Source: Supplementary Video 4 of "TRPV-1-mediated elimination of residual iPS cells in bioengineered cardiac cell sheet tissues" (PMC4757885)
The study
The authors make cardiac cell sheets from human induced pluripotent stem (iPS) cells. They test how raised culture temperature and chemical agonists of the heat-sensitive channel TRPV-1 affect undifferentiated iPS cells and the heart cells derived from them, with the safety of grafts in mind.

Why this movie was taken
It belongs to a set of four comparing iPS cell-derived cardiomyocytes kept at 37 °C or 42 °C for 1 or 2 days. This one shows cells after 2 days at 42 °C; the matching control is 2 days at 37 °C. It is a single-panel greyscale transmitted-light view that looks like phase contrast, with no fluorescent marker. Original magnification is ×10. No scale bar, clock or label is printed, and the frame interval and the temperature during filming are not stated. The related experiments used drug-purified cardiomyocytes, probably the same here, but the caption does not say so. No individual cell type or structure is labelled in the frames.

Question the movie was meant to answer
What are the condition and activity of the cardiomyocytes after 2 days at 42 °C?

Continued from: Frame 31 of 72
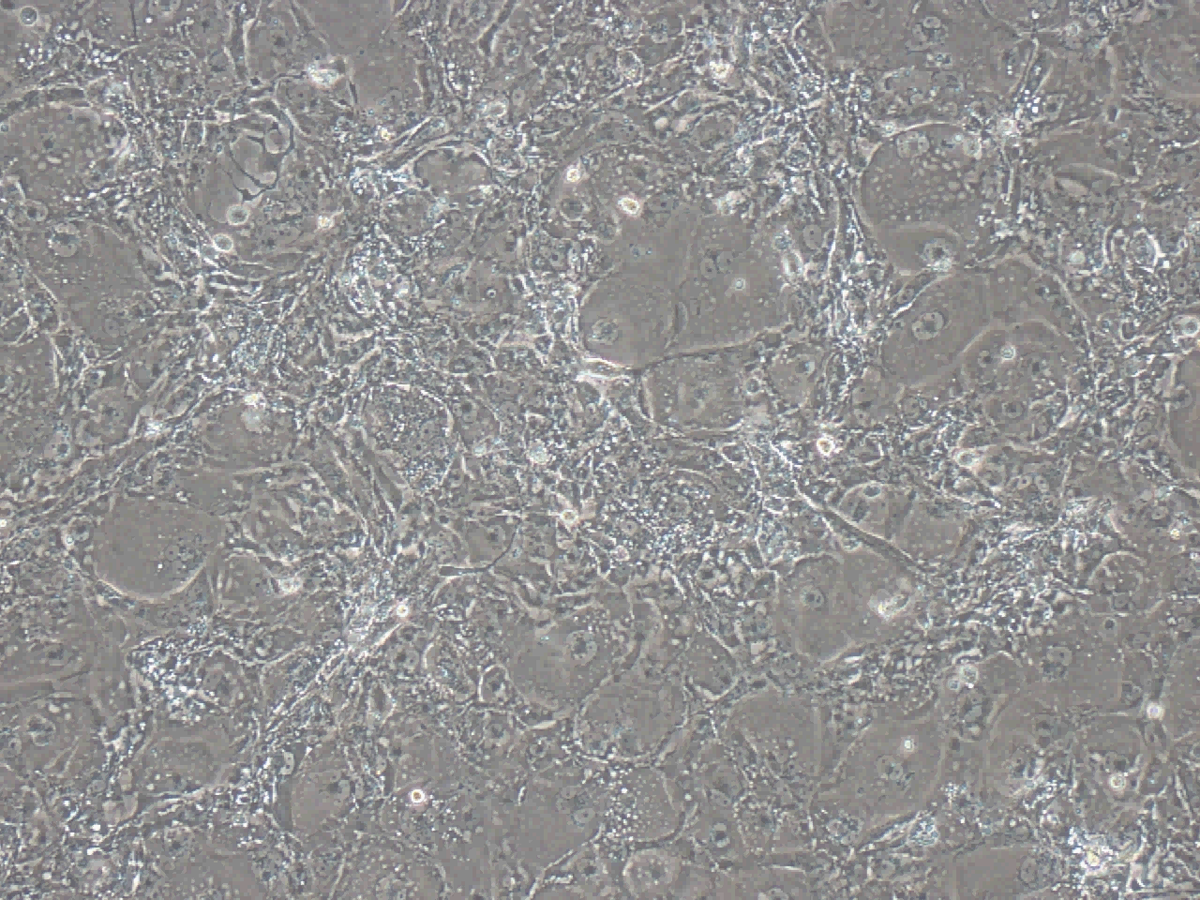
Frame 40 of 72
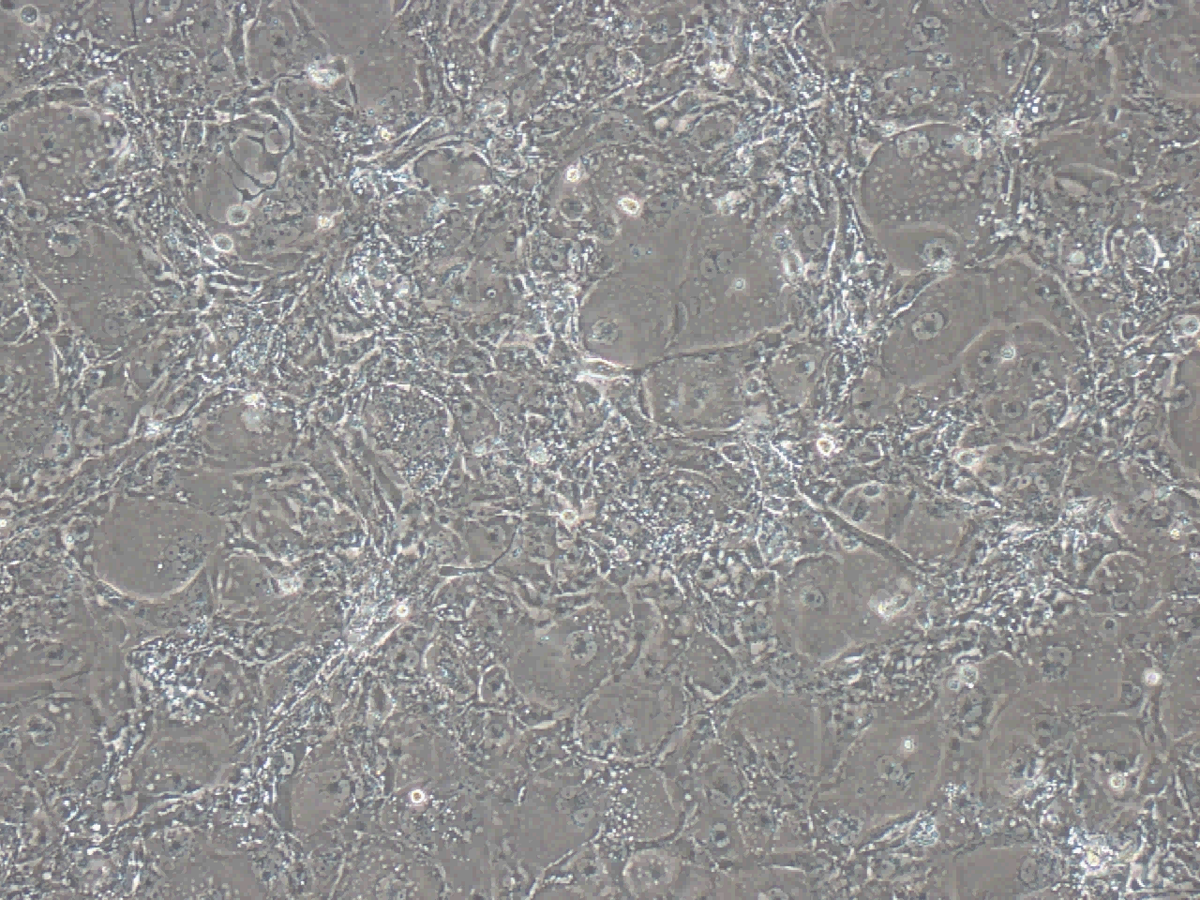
The heart cells stay at rest throughout these nine frames. The granular patches that shortened before, the long strand and the nuclei of the flat cells keep their spacing, with no second pull yet. The pause since the last peak is now about twenty frames, several times longer than the contraction itself, so the pacemaking cells are taking long to reach threshold compared with the time the sarcomeres spend shortened.

The loose rounded body moves past the forked end of the narrow strand and out over the neighbouring spread cell, at nearly the same pace throughout. The strand neither bends nor follows, and the body does not slow as it leaves. This weakens the earlier idea of a cell crawling along the strand, since a crawling cell would be expected to lose its track or change shape there. Slow flow in the medium probably carries it over the layer.

No attached cell blebs or lifts off, so adhesion still holds.

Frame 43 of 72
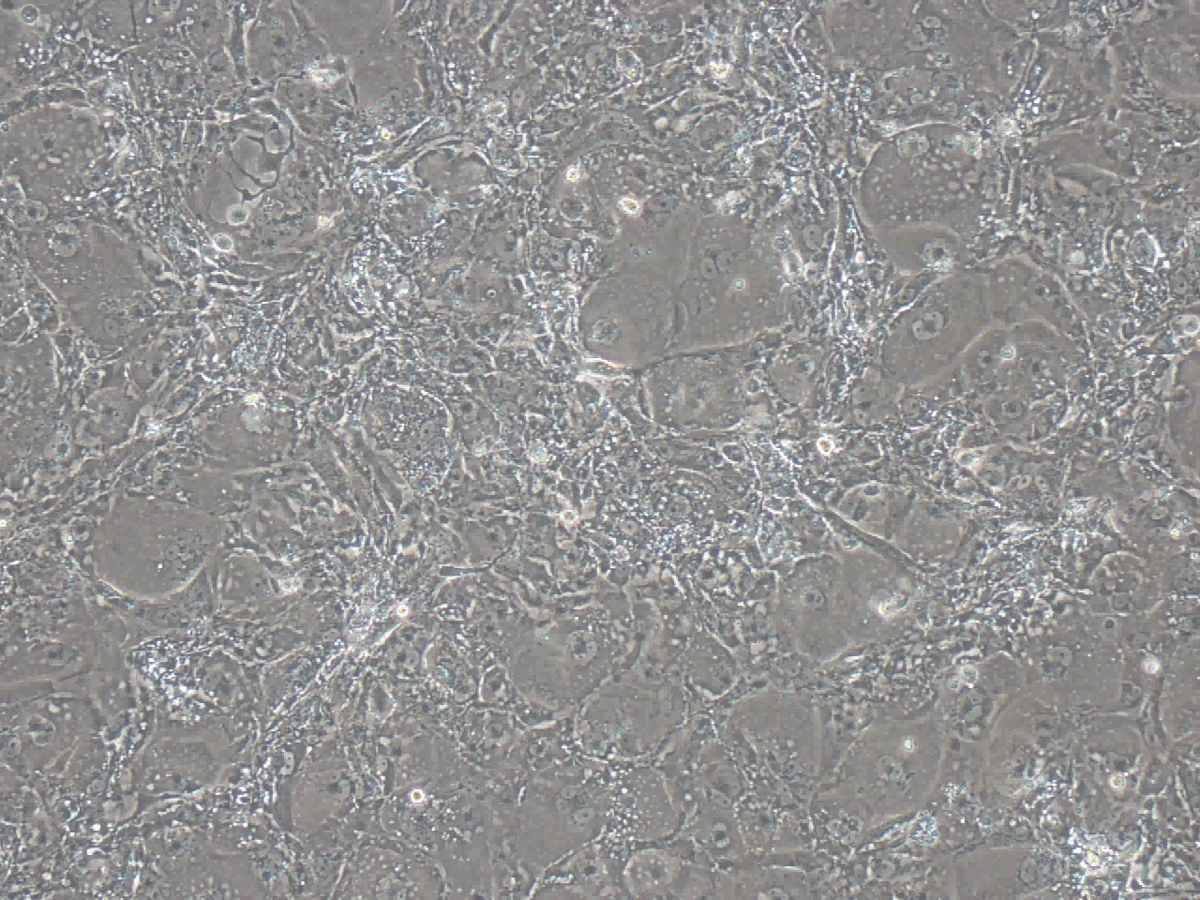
A second contraction begins at frame 43. The same granular, strand-rich patches that shortened in the first beat start to move again, in the same directions and all within one frame, while the broad flat cells between them stay still. This second start comes 25 frames after the first, so the layer is beating spontaneously and slowly instead of having made one isolated twitch. Patches far apart still start together, which suggests that excitation continues to pass through working gap junctions within the time of one frame.

The long strand and the granular area at its end move very little, because they lie outside the most active patches.

The loose rounded body advances a little farther over the spread cell without rebound, so the beat does not reach it. No attached cell blebs, retracts or lifts off.

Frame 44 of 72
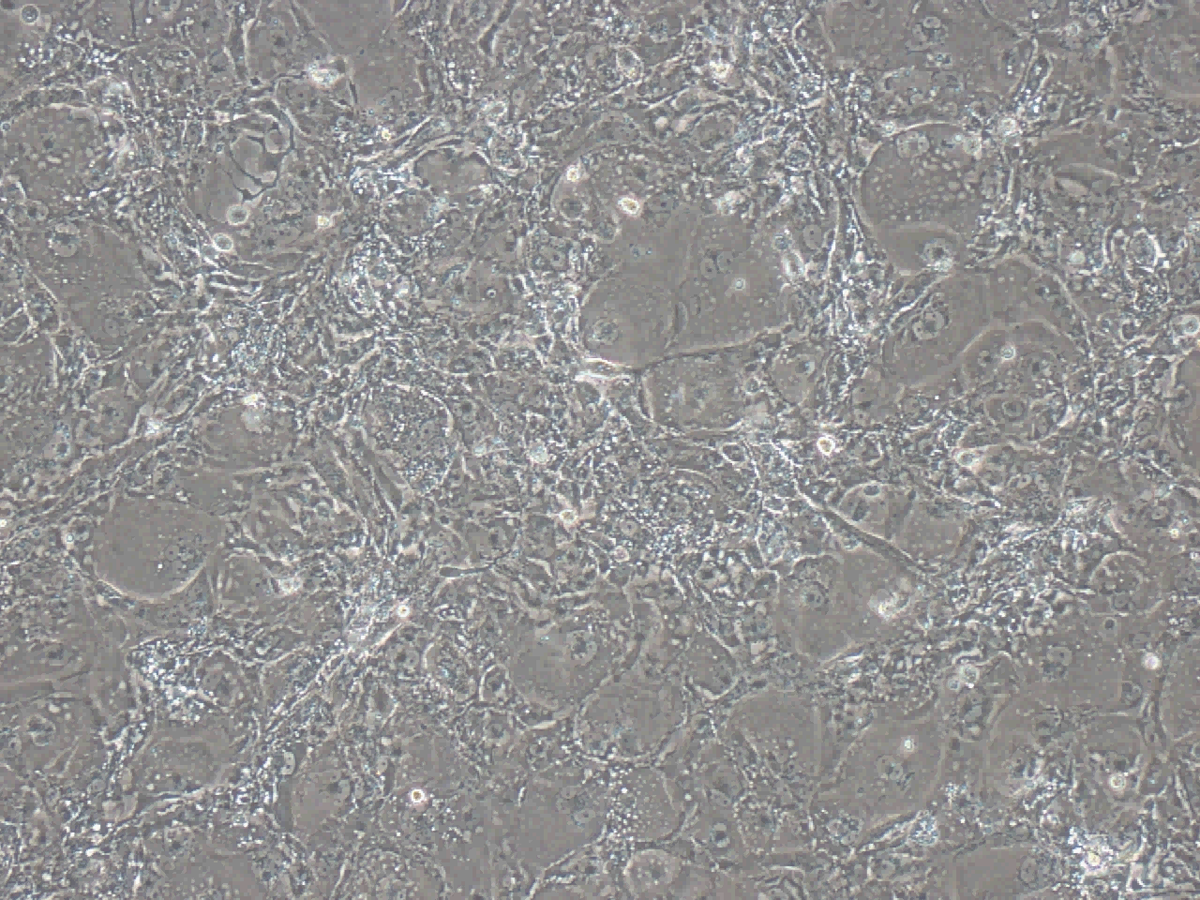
The heart cells reach the peak of the second contraction. The granular band beside the broad nucleated cell is again drawn toward that cell's nucleus, and the other active patches are pulled in the same directions and by similar small amounts as in the first beat. Such close repetition means that the same cells shorten each time and the same neighbours are stretched, so the layer has a stable pattern of contractile and passive areas.

The crisper detail around some nuclei is part of this pull: the contracting tissue is displaced and then redrawn. The large flat cell in the middle of the layer does not move, so it is probably non-contractile, weakly coupled or firmly anchored.

The loose rounded body takes at most a slight step over the spread cell, and no attached cell blebs, retracts or lifts off. After heat the layer still fires and shortens, although the movement stays small.

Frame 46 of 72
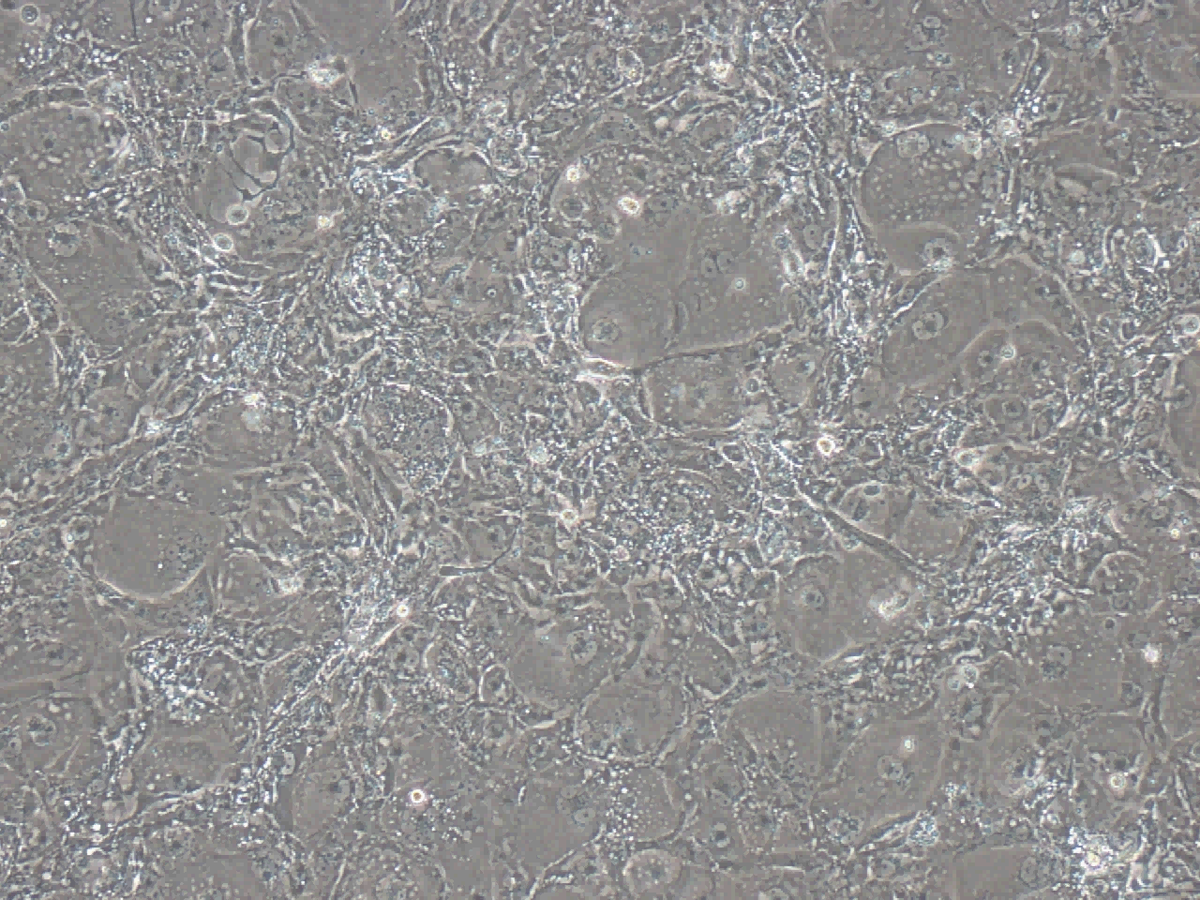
The heart cells hold their contraction briefly and then relax. The active granular patches are still pulled aside in frame 45 and have returned almost to rest by frame 46, with the band beside the broad nucleated cell sliding back away from its nucleus. Relaxation is thus quick and almost complete, which fits working removal of calcium from the cytosol and release of the sarcomeres, though calcium itself is not reported.

Nuclei and inner boundaries also sharpen across the whole layer at frame 46. That part is a compression refresh and not a cell response, but the local recoil under it is real, since it runs in different directions in different patches.

The clearer view shows spread cells with intact-looking nuclei and nucleoli, which argues against widespread nuclear fragmentation. The loose rounded body drifts on in the same direction, and no attached cell blebs, retracts or lifts off.

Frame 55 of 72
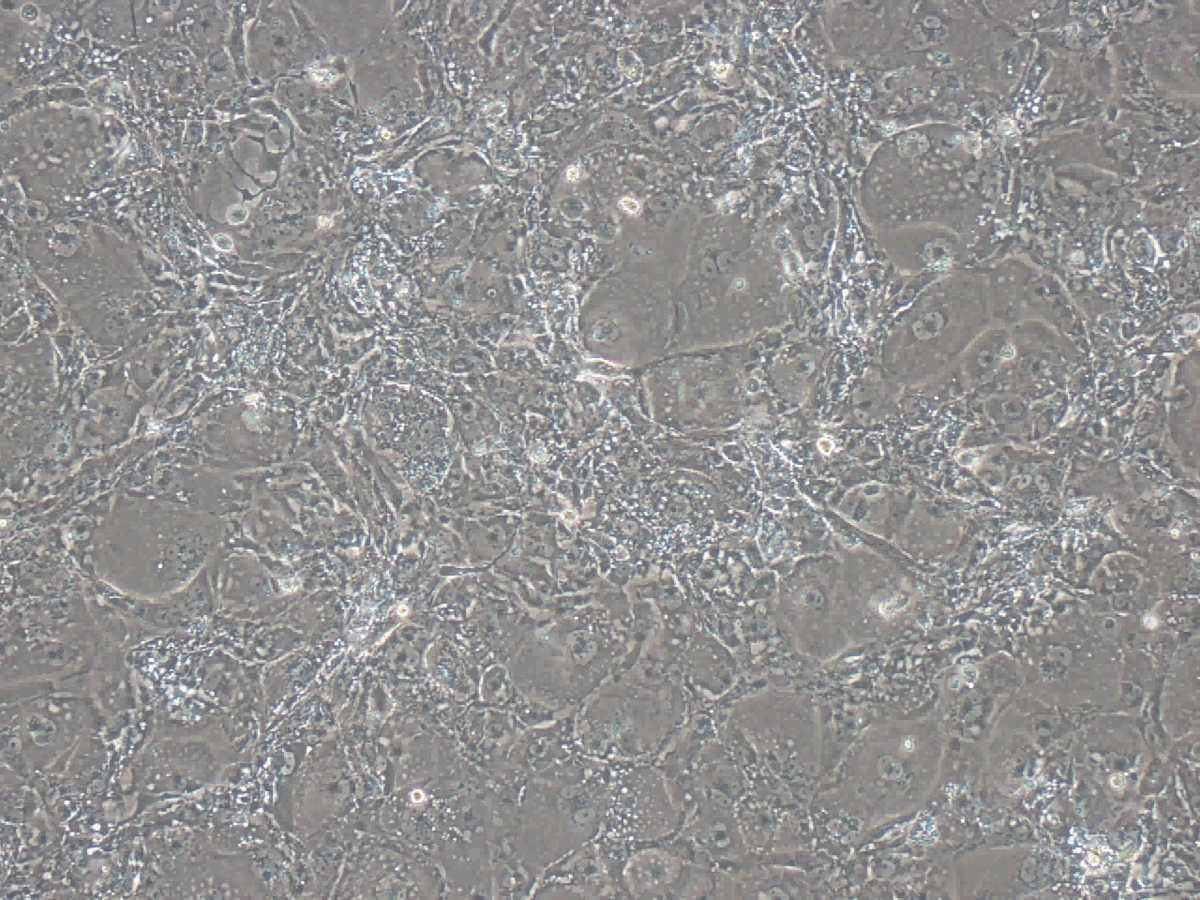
The heart cells rest again after their second beat. Over these nine frames the granular patches, the long strand and the nuclei and borders of the spread cells keep their spacing, and the contracted tissue has returned to where it was. The first two peaks lay about 25 frames apart and each contraction lasted only about four, so most of the cycle is spent waiting for the next depolarization. In other human iPS cell-derived cardiomyocytes, beating frequency rises with the temperature of the bath between 24 and 40 °C [PMC10098744]. Because the temperature during filming is not stated, cooling on the microscope could slow the beat as well as heat damage.

The loose rounded body keeps moving away from the dense cluster over flat, spread cell area, without recoil, while the brighter fixed bodies stay in place. Slow flow in the medium still explains this best.

No attached cell blebs, retracts or lifts off.

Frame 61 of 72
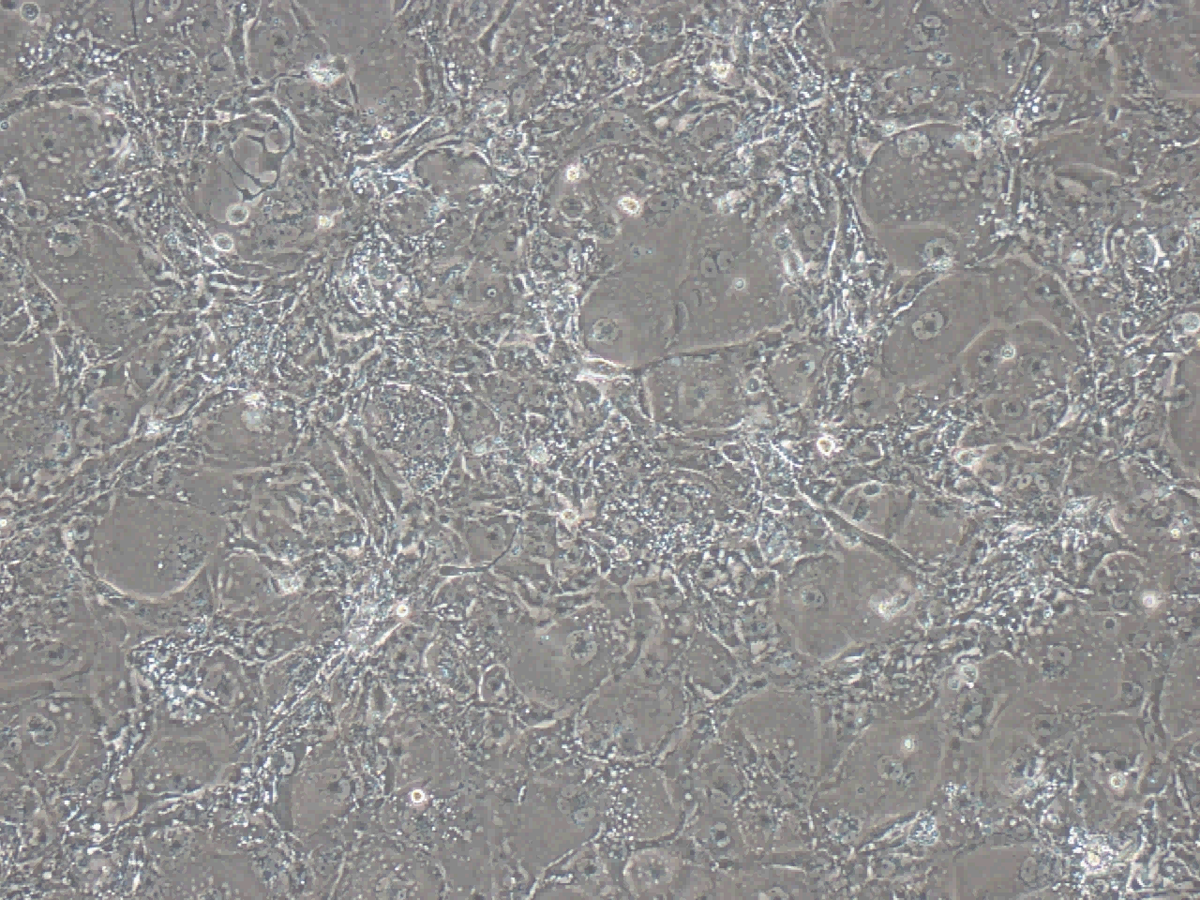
The heart cells stay in the pause between beats over these six frames. The granular patches that contract, the long strand and the spread cells with their nuclei keep their spacing. The refreshed picture at frame 61 moves the whole layer by a hair, without any local pull, so it is not a beat. The layer had rested for longer than this after its first contraction, so the silence here is expected of a slow rhythm and is not a sign of arrest.

The loose rounded body keeps gliding away from the dense cluster and now nears a small cell with a curved, granular border. Its steps stay one-way, and that cell neither reaches toward it nor deforms, so drift in the medium still fits better than active capture or pulling.

No attached cell visibly blebs, retracts or lifts off.

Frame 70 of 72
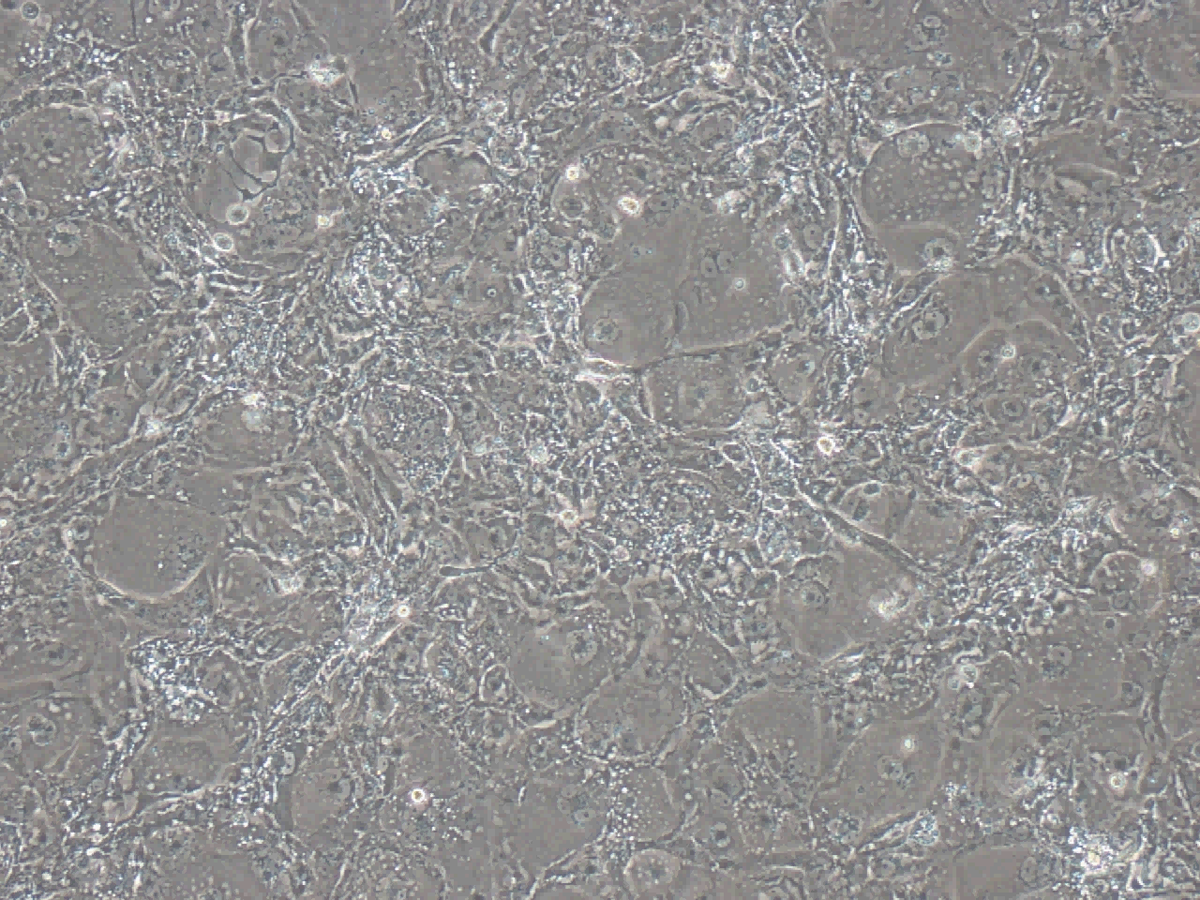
The heart cells rest for seven frames and then contract a third time, beginning at frame 69 and near full pull at frame 70. The same granular, strand-rich patches shorten in the same directions, and the band beside the broad nucleated cell is again drawn toward its nucleus. The peak comes about 26 frames after the second, almost the same interval as before, so a regular spontaneous pacemaker drives this layer. The movement is no smaller than in the first two beats, which gives no sign of fading within the recording.

The long strand moves only slightly and the large flat cell in the middle not at all, so the beat remains patchy.

The loose rounded body reaches and passes over the curved, granular border of the small cell, without recoil. It neither stops nor spreads, so it probably travels above the layer in slow flow. That also explains why it does not follow the beats below. No attached cell blebs, retracts or lifts off.

